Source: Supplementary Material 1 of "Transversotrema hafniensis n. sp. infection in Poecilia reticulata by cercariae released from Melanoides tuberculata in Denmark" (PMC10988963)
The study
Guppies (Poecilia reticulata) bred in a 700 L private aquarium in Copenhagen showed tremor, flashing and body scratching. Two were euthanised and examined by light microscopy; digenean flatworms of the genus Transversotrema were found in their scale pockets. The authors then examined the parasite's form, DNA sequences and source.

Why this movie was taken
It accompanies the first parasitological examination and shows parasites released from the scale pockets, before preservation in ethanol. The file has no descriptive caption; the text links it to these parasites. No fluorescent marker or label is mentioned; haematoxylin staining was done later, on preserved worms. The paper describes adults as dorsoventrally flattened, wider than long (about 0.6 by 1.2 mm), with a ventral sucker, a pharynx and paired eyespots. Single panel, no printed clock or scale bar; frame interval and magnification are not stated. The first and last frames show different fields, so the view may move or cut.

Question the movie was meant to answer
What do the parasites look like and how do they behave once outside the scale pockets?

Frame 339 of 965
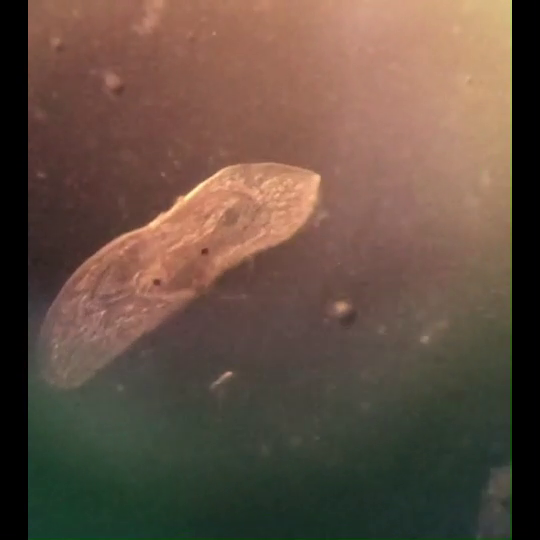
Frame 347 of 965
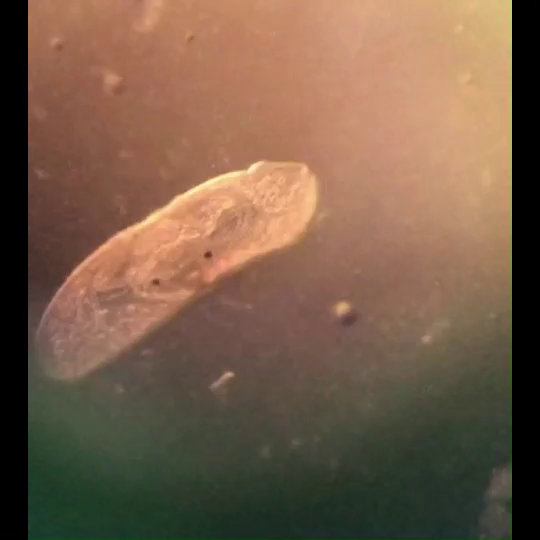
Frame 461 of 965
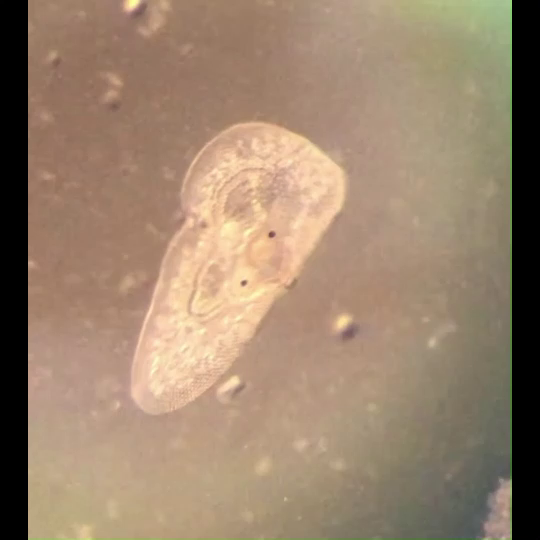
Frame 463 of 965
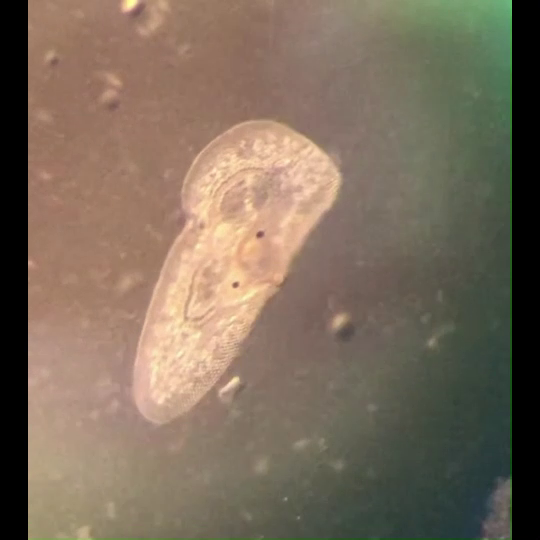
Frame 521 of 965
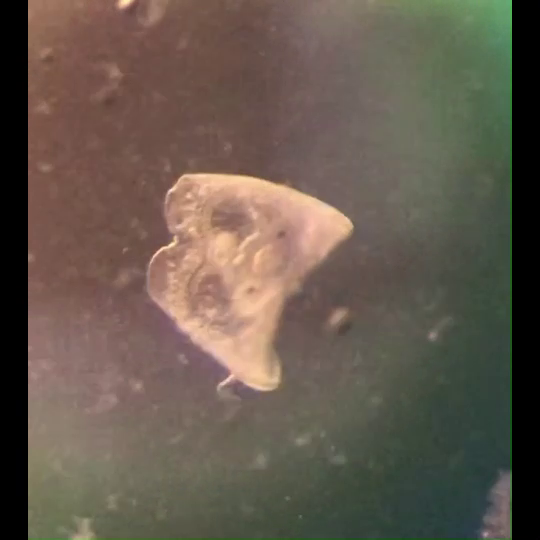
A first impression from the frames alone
Reshaping may keep the flat area nearly constant, so the worm may hold its thickness while changing outline. The fluke switches between a long narrow band (339, 414, 543) and a short four-cornered block (303, 441, 496). By a rough eye estimate, the projected areas are similar. With nearly constant tissue volume, similar area would mean mean thickness changes little. Inference: dorsoventral muscle could hold the thickness fixed while other muscles trade width for front-to-rear depth, which would suit a pocket of fixed height. The notes describe volume trading but not this possible constraint on thickness.

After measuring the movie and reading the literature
The reshaping fluke's flat area is not constant
One scale-pocket fluke filmed outside its fish largely trades body width against depth, but the trade is imperfect: its outline area still varies 1.48-fold and depends on whether it is lengthening or shortening, so constant flat area, and thickness held fixed by muscle, is not supported.

Flukes of this genus live pressed under fish scales. The first reader saw one switch between a long band and a short cornered block, judged the areas similar, and proposed that dorsoventral muscle holds thickness fixed. The decisive measurement, thickness, cannot be made from this file, and only one worm is usable. What can be tested is the area, and it is not constant.

The posture switching is real and happens in one uncut clip. In 105 well-lit frames showing the whole worm, area ranges from 24,930 to 36,971 pixels, a 1.48-fold range with a 10.3% coefficient of variation, against frame noise near 1.4%. Other thresholds give 1.45-1.48. Magnification did not change, and a nearly still worm in another clip varied by 2.4%. In the frames the reader named, blocks are about 17% larger than bands.

The reader was right about one thing. Width and front-rear depth trade strongly, with correlation -0.94, log-log slope -0.82 and no time lag. Each changes about twofold while area changes less. My own first idea, that the two axes cycle out of step, fails this test. But the compensation is incomplete and depends on direction. At a length of 320 pixels, three of three lengthening passes have areas of 35,300-36,900, while two of two shortening passes have 27,500-28,300. At 240 pixels the order reverses, in three of three against three of three passes. The order survives when convex-hull area is used. This covers two closed cycles and part of a third; an earlier, dim lengthening pass gave an intermediate value.

If tissue volume is constant, either thickness or out-of-plane folding must vary. The worm's contrast rises when area falls in five of five exposure windows, and absorption behaves the same way in a different worm, but too steeply for thickening alone. A corner visibly curls in compact frames, and another worm cups out of plane. Thickness change is therefore likely but unproven, and a fixed thickness with folding taking up all the area remains possible at about one in five.

The source paper mentions only 'waving body and ventral sucker movements'. Its drawing, mounted specimens and three supplementary trees show no live shape change. The nearest paper opened, PMC4571110, describes trematode dorsoventral muscle, with no such measurement in the passages read. The constant-area idea should be dropped. What is left is a small, unplanned observation in one detached worm, with mechanism and function untested.

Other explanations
1) Thickness fixed by dorsoventral muscle, area lost only by curling or tilting, about 20%. For: a corner is curled in 379 and 509; the worm in clip 4 cups and tilts; width-depth trading is strong (-0.94). Against: low-area bands (413, 475) show no obvious fold; hull area still varies 1.33-fold; contrast tracks area. Eyespot spacing is larger, not smaller, in compact frames (63 against 56-58 px), against a roll about the front-rear axis; pitch about the width axis is not excluded.
2) Coverslip sets thickness. Mount not stated in what I read. It would predict nearly constant area if the worm filled the gap; not seen. Under 5%.
3) Segmentation, exposure or zoom artefact. Thresholds, bead spacing and still worm argue against it. Under 3%.
4) Width and depth cycling with a time lag. I proposed this and tested it: the correlation is strongest at zero lag, so a lag is not supported.

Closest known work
Nearest opened: PMC4571110 (passages), trematode somatic musculature in ten species, eight cercariae and two metacercariae. Same: dorsoventral fibres in all species examined, leech-like locomotion discussed. Differs: no Transversotrema, and no live area or thickness measurement in the passages read. Left as new: only the area-length measurement in one detached worm. Seen as search openings only, not opened: PMC11177778 and PMC11261639 (hydrostatic skeletons), PMC12818732 (schistosome shape and motility from video), PMC3784775 (leech elongation and contraction). Transversotrema searches returned only the source paper on this genus.

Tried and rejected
Width and depth out of step: rejected, correlation peaks at zero lag. Absorbance as a thickness gauge: right direction, slope too steep. Pooled contrast against area was only -0.42 over all frames and -0.54 over 357-487, because exposure shifts; windows of steadier exposure give -0.73 to -0.90. Eyespot tracking jumped to other spots near 513-535; dropped for eyespot results. Clip 4 as a side view: the worm cups and tilts, so no thickness. First right-worm mask was cut by the window; redone. Frames 325-349 are dim or touch the border; excluded from the main counts.

